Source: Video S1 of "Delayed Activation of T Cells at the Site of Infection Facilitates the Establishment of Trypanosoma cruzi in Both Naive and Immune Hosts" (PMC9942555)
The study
The authors inject fluorescent or luciferase-expressing T. cruzi, the parasite that causes Chagas disease, under the skin of mouse ears or footpads. They follow the parasites, the host cells and the immune response at the injection site.

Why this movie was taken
It is one of four in vivo movies of infected ears, taken at different times after infection; this is the earliest, 20 min after infection. The host is a living, anaesthetised hairless mouse (SKH-1 backcrossed to C57BL/6), imaged without surgery on an Olympus OV100 system. The injected parasites are trypomastigotes expressing tdTomato (red). The methods give a dose of 2.5 × 10^5 parasites in 2 µL per ear. The strain used for this movie is not stated. There is one panel, in the red channel only, with no separate label for host tissue. No clock or scale bar is visible in the supplied frames; the frame interval and pixel size are not given.

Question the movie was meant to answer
Can individual parasites be seen at the injection site at this time, and what, if anything, are they doing?

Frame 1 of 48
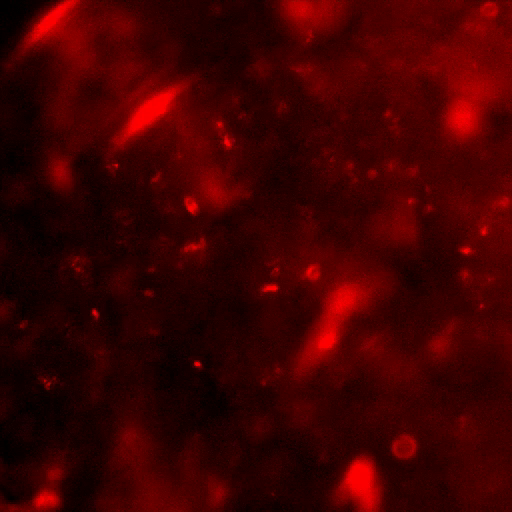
The system is the dermis of a living mouse ear about 20 minutes after *T. cruzi* trypomastigotes were injected into it. The trypomastigote is the infective, non-dividing form: a slender cell, roughly 15–20 µm long, whose flagellum runs along the body on an undulating membrane and drives its swimming. From other work, it must enter a host cell, such as a fibroblast, macrophage or muscle cell, by recruiting host lysosomes or through a plasma-membrane vacuole, then escape into the cytosol and replicate as an amastigote. Until then it is extracellular, among collagen fibres and tissue fluid, and can swim, attach or be taken up by phagocytes.

Many separate small tdTomato-bright bodies, some short rods and others curled into loops, are scattered through the tissue and are probably individual parasites, flexed or seen at different angles. Fainter specks may be parasites out of focus, or debris. The much larger, diffuse spindles and blobs are too big for single parasites; they are probably autofluorescent hair or gland structures, or out-of-focus parasite clusters. Host cells are unlabelled, so this frame cannot separate free parasites from attached or internalised ones. Later frames can test motility: whether the bodies change shape in place, travel, or stay still.

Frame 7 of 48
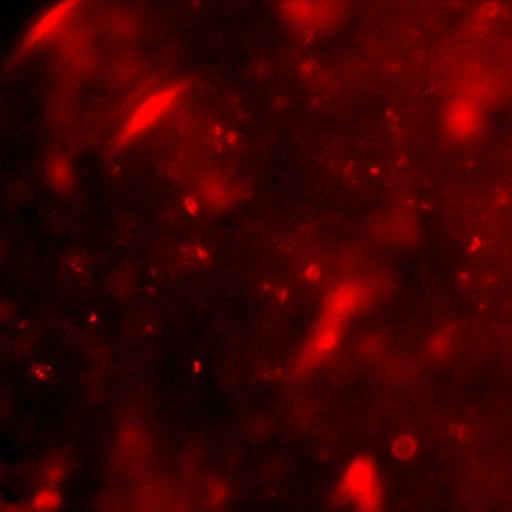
Many of the trypomastigotes are alive and motile, but over this interval they mostly flex, turn or shift by about a body length instead of crossing the dermis. The rod beside the large central spindle, at first longer than most bodies here, comes apart by frame 5 into two separate bright bodies: a fainter one that stays put and a brighter one that stands upright and starts to draw away. It was therefore probably two parasites lying end to end. Near the right tissue edge, a small parasite closes on a crosswise neighbour and the two touch or overlap by frame 7. An isolated parasite swings upright by frame 4, and a ragged one toward the opposite edge shifts and compacts in frame 6.

The large diffuse structures stay fixed, so tissue drift or the mouse's breathing cannot explain these movements; flagellar beating probably does, although the flagellum itself is not resolved.

Two bright loops and the rounder ring barely change, so my earlier reading of loops as flexed parasites needs caution: these could be immobile parasites or autofluorescent or optical features. Without a frame interval, beat rate and speed cannot be calculated.

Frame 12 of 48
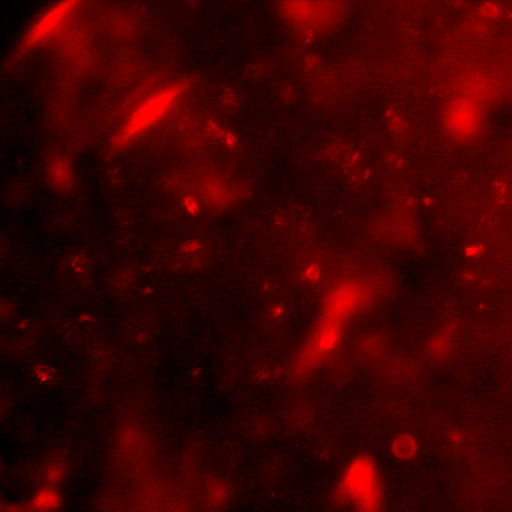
The trypomastigotes keep moving but mostly stay where they are. Near the right tissue edge, the two parasites that had just met are resolved as a bright tilted body with a dimmer one beside it in frames 8 and 9, then merge into one broad crosswise body from frame 10. What looks like one cell pivoting is therefore at least partly two parasites overlapping, and it does not show a cell anchored at one point. The small rod on the opposite side holds its position through frame 11, then stretches crosswise into an arc in frame 12. The ragged body below the upper loop folds into an arch, then a compact rod.

Some parasites do travel. The brighter of the pair beside the spindle creeps about a loop's width away from its partner, with its largest step last, while the partner stays put. The isolated parasite that had swung upright fades abruptly to a faint spot in frame 9 while its neighbours stay bright, so it probably tilted or left focus, not bleached. In the dim cluster farther right, bright spots regroup too quickly to trace individuals.

The two loops and the ring still hold their shape, strengthening the doubt that they are motile parasites.

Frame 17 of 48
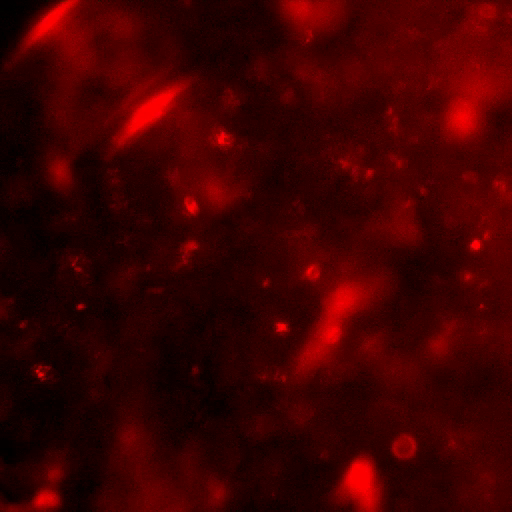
The trypomastigotes still spend much of their effort on bending and turning, but a few make slow net progress. The parasite beside the central spindle advances by more than another loop's width away from the nearby loop, mostly by frame 15. It then nearly stalls, lengthens and turns from upright to crosswise. Across the tissue, the arched parasite straightens, then creeps a similar distance in roughly the opposite direction. Opposed movements beside fixed neighbours argue against fluid flow or tissue drift and favour self-propulsion. The advance-and-stall pattern might come from working through gaps in the collagen, which is not visible here.

Other parasites meet or part. Near the upper spindle, two bright bodies that had lain side by side converge and overlap from frame 14, so they are probably two parasites, although one long cell curling up is possible. Near the right edge the overlapping pair separates again in frame 15, a smaller body emerging on the outer side while the brighter one stays. The parasite below the upper loop extends a thin tail from frame 15.

The loops and ring remain rigid, and nothing yet shows host-cell entry.

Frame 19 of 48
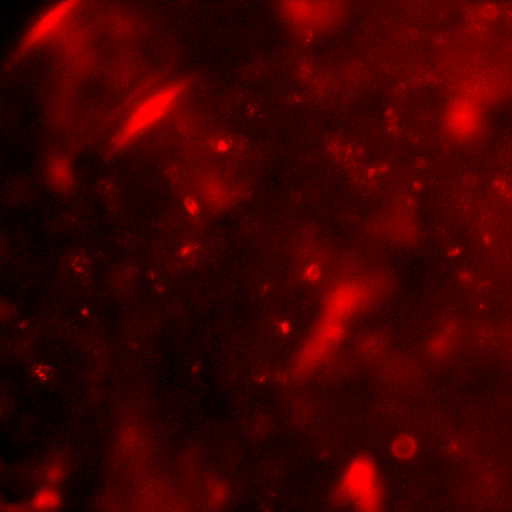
At least one trypomastigote now turns its beating into clear travel. The brighter parasite near the right tissue edge, which has just separated from its smaller neighbour, shifts slightly at first, then jumps more than one and a half visible lengths toward the tissue interior by frame 19. It lengthens crosswise, roughly along its path, as expected of a swimmer. Its smaller neighbour stays behind, as do the nearby loop and large structures, so neither tissue drift nor local fluid flow carried it.

Other parasites mostly keep reorienting. The parasite beside the central spindle swings back toward upright with little progress, and the small rod across the tissue turns upright with a slight shift. The one below the upper loop loses its tail and becomes a short crosswise body, by curling or tilting out of focus. In the dim cluster, spots rearrange too fast to follow individually. These differences probably reflect local confinement, although unequal vigour is also possible.

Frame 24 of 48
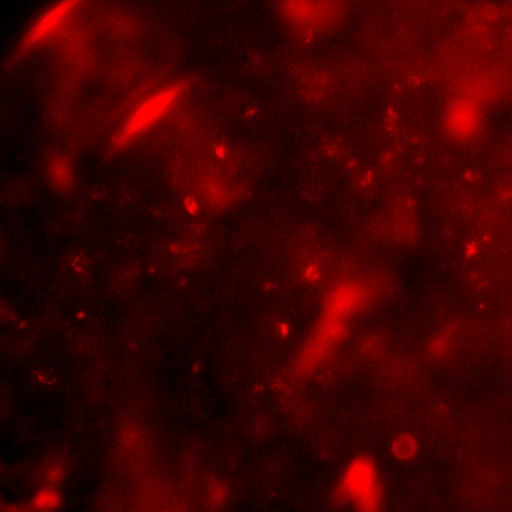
The trypomastigotes are still swimming vigorously, but the one that looked like a clear traveller now turns back. The parasite near the right tissue edge lingers while pivoting, then lengthens crosswise and shifts more than its visible length back toward that edge by frame 23, ending tilted upright within about a body length of where its run began. I should therefore read its earlier jump as part of an excursion. From other work, *T. cruzi* epimastigotes interrupt tip-to-base swimming beats with base-to-tip beats that reorient the cell (PMC7522242); such a switch could explain the turn here, as could an obstacle in the matrix, though no walls are visible.

Movement in depth matters too: farther up, a parasite brightens abruptly, spreads into a faint, broad disc for two frames and is bright again in frame 24 almost in place. A disc that sharpens back into a body is what a parasite crossing the focal plane should look like. In the dim cluster, spots resolve into a curved chain from frame 22, perhaps parasites along a shared tissue boundary, though changing focus could reveal the same pattern.

Elsewhere, the parasite below the upper loop stretches again, and the ragged one near the opposite edge uncurls into a wavy line. The loops and ring remain rigid.

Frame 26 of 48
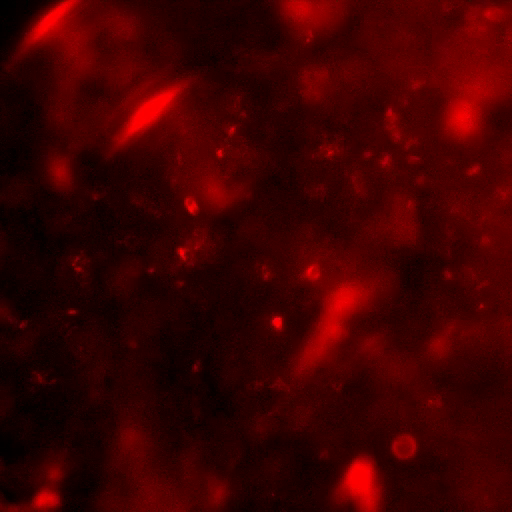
The trypomastigotes are still swimming, and the one near the right tissue edge makes a second run inward. It leaves in frame 25, lengthened along its line of travel, and goes at least as far again in frame 26, covering nearly three visible lengths in two frames. Because the nearby loop and ring stay put, self-propulsion explains this best. It shrinks and dims on the way, probably by tilting or swimming out of focus. This run heads off more obliquely than the first, so the parasite is not simply retracing one track; it may have reoriented between runs and found another way through the matrix, which is not visible.

Smaller movers shift by about a body length at most: the rod across the tissue slips sideways as it turns crosswise, and the parasite beside the central spindle leaves its stalling point and starts back the way it came. The one below the upper loop gathers into a compact upright body.

In the dim cluster, the curved chain breaks up within two frames, weakening my idea of parasites lined along a shared boundary; it was probably a chance arrangement of moving cells.

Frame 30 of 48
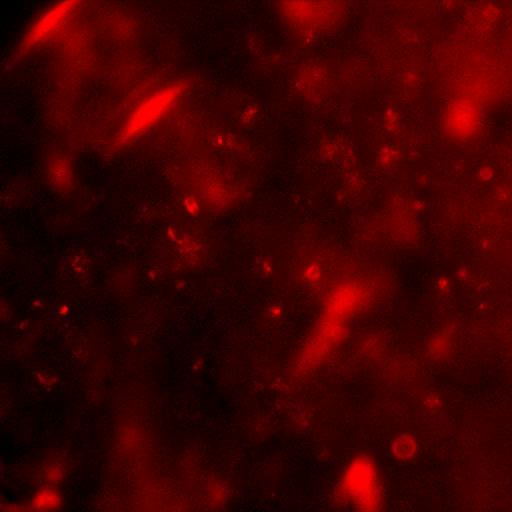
The trypomastigotes alternate beating in place with short advances, and one now retraces its route. The parasite beside the central spindle continues back toward the nearby loop, lengthening obliquely as it makes its main step in frame 28, then shortening and dimming; it has undone about half of its earlier advance. Near the right edge, the parasite that had just run inward brightens again and creeps on in the same general direction by about its own length. Unlike its first run, this one has not been reversed. Across the tissue, the small rod slips sideways once, then holds position.

The body below the upper loop stays compact at first, then from frame 29 a narrow bright end extends outward roughly a loop's length while a fuzzier part trails. It is either uncurling into a swim or two parasites pulling apart.

Farther up near that edge, a short oblique body gives way to a round ring close by from frame 29. If this is the same parasite, curling or defocus made the ring, so ring shape alone cannot rule out a live parasite.

In the dim cluster, spots fade, then form a curved band by frame 29. This reopens the shared-boundary idea I had weakened, without proving it. Host-cell entry remains undetectable without a host label.

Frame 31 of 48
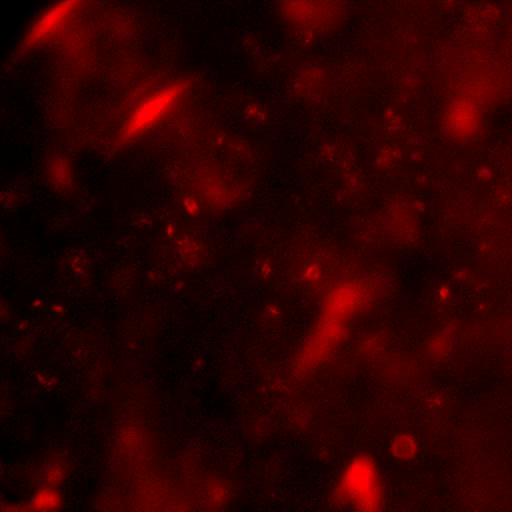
The trypomastigotes are still active, mostly changing shape over this single step, with short displacements rather than a long run. Near the right tissue edge, the traveller advances again by about its visible length and becomes an upright body, while the small rod across the tissue slips sideways and turns crosswise. The bright end that had stretched out below the upper loop is now a separate upright body, with the fuzzy part left behind, which favours two parasites over one uncurling. These directions differ while the large structures stay fixed, again favouring flagellar beating over drift.

The recent ring near the right edge closes into a compact body at almost the same place. This supports a parasite curling, tilting or changing focus, and further weakens ring shape as a sign of immobility. The larger ring and two loops persist.

The whole field, fixed structures included, is nearly 30% dimmer in this frame, which points to illumination or exposure. Dimming here therefore says nothing about parasites leaving. Allowing for it, the dim cluster's curved band is still there, slightly more broken.

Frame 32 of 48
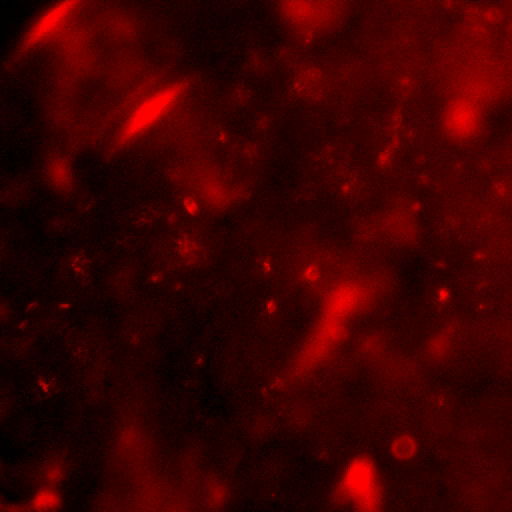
The trypomastigotes remain motile, but in this single step they mostly bend, turn and change depth instead of travelling far. The ragged one near the tissue edge folds its wavy body into a compact, spiky shape, while the isolated parasite beside the central spindle gathers into a short upright body, a little farther back along its earlier route. Across the tissue, the small rod lies crosswise and advances by about its own length, as a neighbouring rod shifts the opposite way and dims. Such opposed movements again point to independent flagellar beating.

The two-lobed body near the upper spindle nearly disappears, leaving only a faint spot nearby, and the one below the upper loop also fades. Both do so although the field as a whole regains almost all its earlier brightness, so they probably tilted or swam out of focus; the loops and larger ring stay sharp.

Beside the dim cluster, separate spots give way to a wavy chain, while the curved band itself shrinks to one bright spot. The general recovery of brightness cannot explain a changed pattern, so parasites have moved or changed depth, but individuals cannot be matched.

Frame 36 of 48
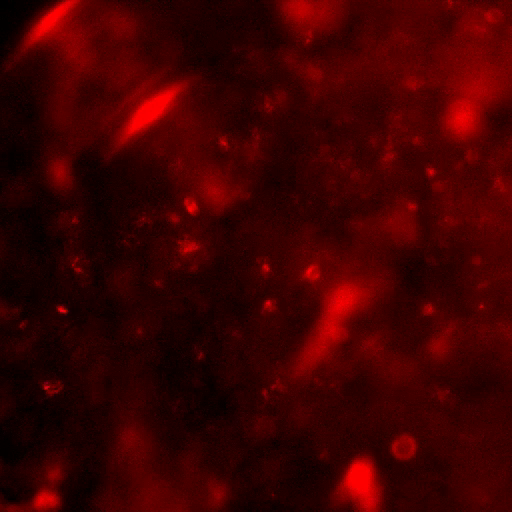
The trypomastigotes keep alternating between beating in place and short runs. The traveller near the right tissue edge pauses until frame 34, stretches obliquely in frame 35, then moves inward by roughly its own length, shrinking and dimming. Lengthening before an inward advance has now recurred, which fits a parasite straightening to swim and then curling, tilting or leaving focus. Since frame 24 its halting steps have added up to about six visible lengths of net travel, so it is no longer just shuttling near its starting point.

Across the tissue, the small rod slips inward by about its length or more, dims, and a bright rod is back near its starting place by frame 36. If this is the same parasite, it has made a local out-and-back excursion; swimming reversals or matrix confinement could produce it. The two parasites beside the central spindle only flex and turn. Near the opposite edge, a slender oblique body sharpens in frames 33 to 35, probably a parasite rising into focus, then shrinks to a spot.

The dim cluster's spots disperse and fade, while an arc of spots emerges nearer the upper spindle and also breaks up. Such short-lived arrangements favour moving parasites or changing focus over a stable boundary. The loops and larger ring remain unchanged.

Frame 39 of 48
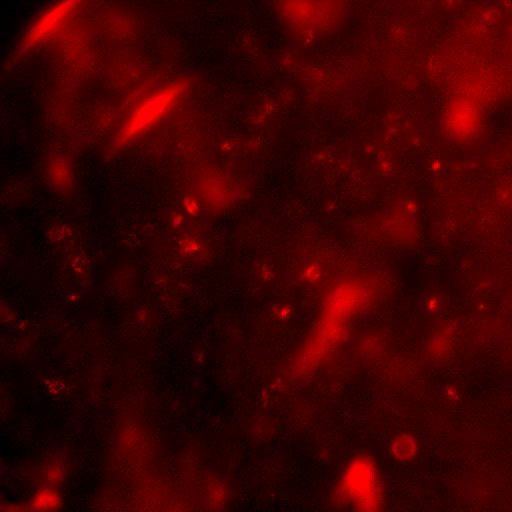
The trypomastigotes keep alternating between local beating and short swims, and the lower of the two parasites beside the central spindle is now travelling after mostly flexing and turning. It holds position through frame 37, then advances in two similar steps toward the spindle, covering about its visible length and ending stretched crosswise. Its upper neighbour stays almost in place, dimming and spreading. Across the tissue, the small rod sets out inward again, thinning obliquely in frame 37 and shrinking to a spot by frame 38, where it nearly stops. Its return is not seen here, so only the outward leg supports shuttling.

Near the opposite edge, a small spot gives way to a broader, speckled clump and then a dim ring, probably a parasite curling or leaving focus; fast beating blurred within one exposure could also produce the speckle. Below the right-edge parasites, a faint body gradually sharpens as it shifts slightly, as if rising into focus. The two loops and larger ring remain fixed, so these displacements are not tissue drift.

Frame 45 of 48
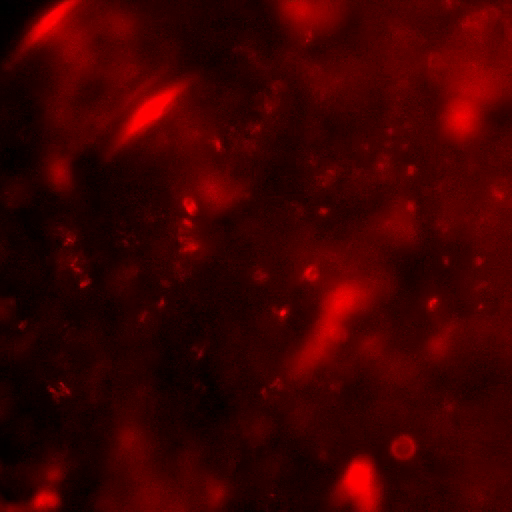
The trypomastigotes keep alternating short swims with stalls. The lower parasite beside the central spindle, which had just advanced, now only turns and shortens, while its upper neighbour fades into a soft disc by frame 44, probably by leaving focus. The body below the upper loop slips sideways about its own length, mostly from frame 43, to lie between that loop and the fuzzy body beneath it. Across the tissue, what is probably the small rod travels further inward until frame 43, about three visible lengths, and then holds beside a fixed speckled structure. This time it does not come back, so it is making net progress, as the right-edge traveller did. That traveller now stays within about a body length.

Beside the dim cluster, a bright spot fades by frame 41 and another sharpens nearer the cluster in frame 42. One parasite could have dipped through the focal plane while swimming, but two are also possible. The dim ring near the opposite edge resolves into a compact body by frame 42, supporting a curled or defocused parasite. Below the right-edge parasites, the body that had sharpened blurs again immediately, so depth changes run both ways. Host-cell entry remains undetectable.

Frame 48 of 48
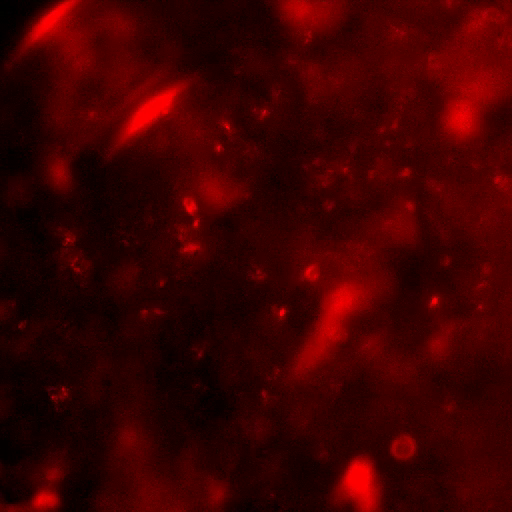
The trypomastigotes remain motile to the end, still turning, changing depth and making only short swims. Above the central spindle, the soft disc sharpens into a few bright points by frame 47, which supports my reading that this parasite had left focus, not stopped. Others do the reverse: a body on the outer side of the dim cluster, toward the central spindle, is sharp in frame 46 and blurs into a faint ring from frame 47, while the one that had sharpened in frame 42 stays sharp. The small rod across the tissue spreads into a dim disc in frame 46 and nearly vanishes, so its stop was probably followed by a move out of focus. The parasite below the upper loop turns upright with a small sideways shift in frame 47, then holds.

Near the upper spindle, a diffuse speckled arc appears in frame 46, and compact bodies stand out nearby by frame 48. They could be parasites curling or entering focus, but identities cannot be matched. The loops and larger ring stay fixed.

Overall, the movie shows individual, live parasites in the skin at 20 minutes. Most move locally, with reversals and stalls, but at least two cover several body lengths. Matrix confinement or frequent changes of swimming direction could explain the limited spread; adhesion and host-cell entry cannot be judged without a host label.

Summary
At about 20 minutes after injection, *T. cruzi* trypomastigotes in the mouse ear are live, flagellum-driven swimmers. From other work, this non-dividing form must enter a host cell before it can replicate. No clock is given, so times here are frame numbers.

From frames 1 to 17, most motile tdTomato-positive bodies bend and turn within about a body length, neighbours meet, overlap and part, and one beside the central spindle creeps several body lengths away from its partner. Between frames 18 and 24, a parasite near the right tissue edge runs inward and returns. From frame 25 it runs inward again on a different heading and, by halting steps, ends about six visible lengths away by frame 37. Over frames 25 to 33 the spindle parasite retraces most of its route. In frames 36 to 43 a small rod across the tissue makes several lengths of net progress. Several parasites fade or sharpen, often through a disc or ring, probably by crossing the focal plane; frame 31 is dimmer across the whole field, which is not biological. Large diffuse structures, two bright loops and a larger ring stay fixed to within a small fraction of a body length, so tissue drift cannot explain the movement. Neither the matrix nor host cells are labelled.

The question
Yes, individual parasites can be seen, and many are moving. The movie answers this clearly for visibility and motility, but only partly for what the parasites are doing. Frame 1 shows separate small bodies. Frames 1–17 show turning, overlap and slow opposed progress; frames 18–24 show a run and return, and frames 25–37 show net travel beside fixed neighbours. The study's 24 h ear movie shows almost none of this change, so neither the imaging nor the living ear produces it by itself, though the frame intervals are not given.

Some bodies remain uncertain: the two loops, the larger ring and a few small sharp spots never move, and parasites in the dim cluster cannot be followed individually. Speed, attachment, phagocytosis and host-cell entry cannot be judged without a time scale, pixel size and host label.

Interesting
1. Parasites reverse or retrace their paths, yet some still make net progress. The right-edge parasite runs in, returns, then leaves on a new heading (frames 17–37), and the spindle parasite goes out and comes most of the way back (frames 5–33). I am fairly sure of the paths, but not of their cause. In culture without tissue, *T. cruzi* trypomastigote tracks can already be long or highly confined, and parasites near mammalian cells spread more slowly (PMC7522242); *T. brucei* in mouse ear dermis is entangled in collagen and moves back and forth (PMC4956260). Either behaviour could operate here. Faster volumetric imaging with second-harmonic collagen imaging could separate them.

2. Parasites differ in behaviour: some stay near one place or advance and stall while others run. This could reflect local confinement, transient adhesion or unequal vigour. The difference is moderately certain, though movement in depth could hide travel and overlapping parasites can look like one cell pivoting or splitting. Tracking parasites in 3D, in skin and in collagen gels of known pore size, would test it.

3. Two loops, a ring and a few small spots stay rigid among moving parasites. They could be immobile or dead parasites, or autofluorescent or optical features. Their immobility is clear, but their identity is not, since a smaller ring resolved into a compact body (frames 29–31). Uninjected ears, spectral imaging and a viability or host-cell marker would help.

